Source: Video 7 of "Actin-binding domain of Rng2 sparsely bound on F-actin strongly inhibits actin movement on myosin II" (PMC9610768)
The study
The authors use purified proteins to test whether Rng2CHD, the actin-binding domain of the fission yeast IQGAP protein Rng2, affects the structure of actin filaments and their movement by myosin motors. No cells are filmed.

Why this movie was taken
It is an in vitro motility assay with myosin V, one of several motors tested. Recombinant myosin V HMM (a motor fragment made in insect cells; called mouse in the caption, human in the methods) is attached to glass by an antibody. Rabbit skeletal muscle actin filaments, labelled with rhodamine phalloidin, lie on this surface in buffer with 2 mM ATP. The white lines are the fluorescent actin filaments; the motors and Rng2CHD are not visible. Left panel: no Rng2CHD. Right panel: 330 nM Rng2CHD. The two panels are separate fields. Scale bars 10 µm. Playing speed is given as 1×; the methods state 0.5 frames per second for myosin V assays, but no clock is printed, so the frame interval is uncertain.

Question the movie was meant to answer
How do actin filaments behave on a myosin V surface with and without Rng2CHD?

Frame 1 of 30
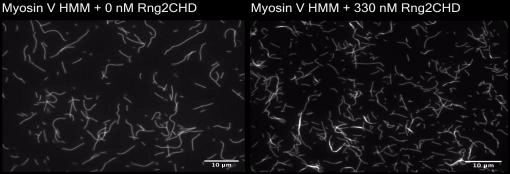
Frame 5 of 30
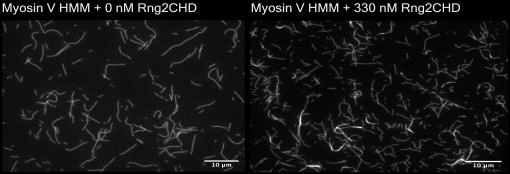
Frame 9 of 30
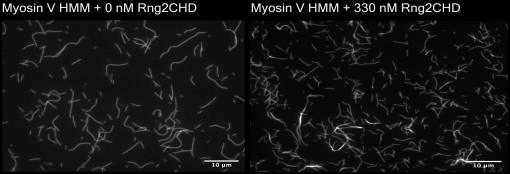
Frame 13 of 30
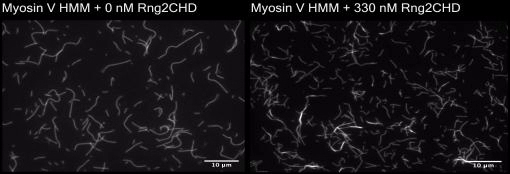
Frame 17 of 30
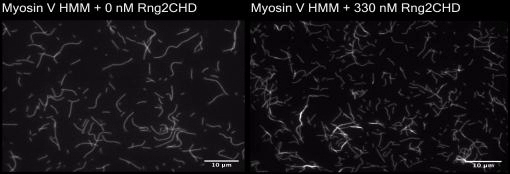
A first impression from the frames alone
Myosin V keeps moving actin, including bundle-like assemblies, at 330 nM Rng2CHD. Seen: thin filaments change place throughout, and the thick upright segment slides about 3.6 µm along its axis, roughly 0.13 µm per frame, close to single filaments. According to the summary, filaments on muscle myosin II hardly move at the lower dose of 200 nM. Inference: Rng2CHD does not simply cover the site that all myosins need, and it does not stop motion merely by crosslinking filaments. It may change actin in a way that weakly bound myosin II senses and myosin V tolerates. Low Rng2CHD occupancy in this chamber remains possible because the protein is invisible.

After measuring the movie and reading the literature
Rng2CHD does not stop myosin V moving actin
In one filmed field, 106 of 119 tracked actin filaments kept sliding on myosin V in 330 nM Rng2CHD, as the source paper already plots, and three of five bright filament clusters slid too, one crept and one did not advance.

What this movie cannot show comes first. Rng2CHD is invisible, so its presence on these filaments is untested; there is one myosin V field per dose, and no control of equal filament density.

Within those limits, actin keeps sliding on myosin V in 330 nM Rng2CHD. Of 119 tracked short filaments, 106 moved, against 64 of 67 without it. Median displacement was 0.153 against 0.187 µm per frame, ratio 0.82, CI 0.69-1.02. A rank test gives p=0.001, but the ratio shifts with the linking gate, so mild slowing is possible and not settled. On muscle HMM with 200 nM the same tracker reads 0.006-0.007 µm per frame, with no moving track of 64 in the resampled field. The second movie of that condition is the same field, so this is one comparison.

The bright upright segment shifts 3.6 µm, as the first reader wrote. Streaks inside it move more slowly, 0.091 µm per frame. Of five bright clusters followed, three slide at 0.09-0.12, one creeps at 0.035 and one does not advance. "Bundle-like assemblies move" is therefore true of three of five hand-chosen examples. Are they bundles? Overlaying the control on itself 108 ways reproduces the moderately bright pixels (median 12.6% against 12.9-16.7%). It falls short for the brightest, 1.0% against 2.1-3.4%, and frame 1 exceeds every overlay. Some true association is possible, from Rng2CHD or from the 0.5% methylcellulose in this buffer, although untagged Rng2CHD barely bundles actin in the pelleting test.

The reading that Rng2CHD does not block a site all myosins need is sensible. Calculated occupancy is about 26%, above the 7.7% listed for 95% inhibition on muscle HMM, but in another buffer. "Weakly bound myosin II senses it" does not match the paper's main account, failure of the ADP-bound step. Myosin II itself is not uniform: HMM with ADP still creeps.

The paper already reports the main result in Fig 1B, its title and text. PMC4422724 describes an actin mutant with the same class-specific pattern. Methods give 0.5 frames per second, about five times too slow to match Fig 1B; roughly 0.4 s per frame reconciles them. The finding is ordinary and in print; only weak cluster behaviour is left.

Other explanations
1. Low occupancy in the myosin V chamber. For: invisible protein, different buffer. Against: similar salt, calculated 26%, and Fig 1B is unslowed at 1 µM, where the formula gives about half. 20%.
2. Methylcellulose, listed only for the myosin V buffer, holds filaments down and hides a detachment defect like that on Dictyostelium myosin II. Against: would not by itself rescue speed. 20% as contributor.
3. Some filaments truly associate, by Rng2CHD or methylcellulose. For: >4x pixels about twice the overlap null, frame 1 above its maximum; upright cluster moves as a group. Against: most frames lie within or near the null range; streak slopes within the upright cluster spread from 0.05 to 0.14. 35%.
4. Clusters are chance overlap, crowding and shared tracks only. For: >2.5x class fits the null. Against: the >4x excess. 65%.
5. Mild real slowing. For: ratio 0.82, about 0.78 in Fig 1B at 330 nM, p=0.001. Against: CI reaches 1.02, gate-dependent, one field, no slowing at 33 nM or 1 µM in Fig 1B. 30%.
6. Drift or splicing: not seen.

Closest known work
Nearest: PMC9610768 (source; opened), same result over four doses. What is left as new: only the cluster behaviour (3 of 5 slide, 1 creeps, 1 stays) and the timing mismatch. PMC4422724 (opened, passages): G146V actin impairs motility on skeletal myosin II, not myosin V; same class-specific pattern, but a mutation and not a bound protein. PMC8315802 (opened, passages): same Rng2 domain on membranes bends actin into rings that contract with muscle myosin II; no myosin V gliding in passages read. PMC11338116 (abstract only): tropomyosins inhibit myosin-1C differentially.

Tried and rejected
Whole-profile correlation speeds for clusters: underestimated U (0.046 v 0.102 by streak slope), replaced. Two-overlay null: too few, replaced by 108 overlays, which weakened my earlier view that density explains nearly everything. Thin-tail tip slope (0.039): threshold jumps between filaments. Intensity correlation: not a speed. Still-fraction difference: not significant. V4 left as a repeat: same field as V2. Absolute speeds: not claimed. Dictyostelium + Rng2CHD panels: not tracked.

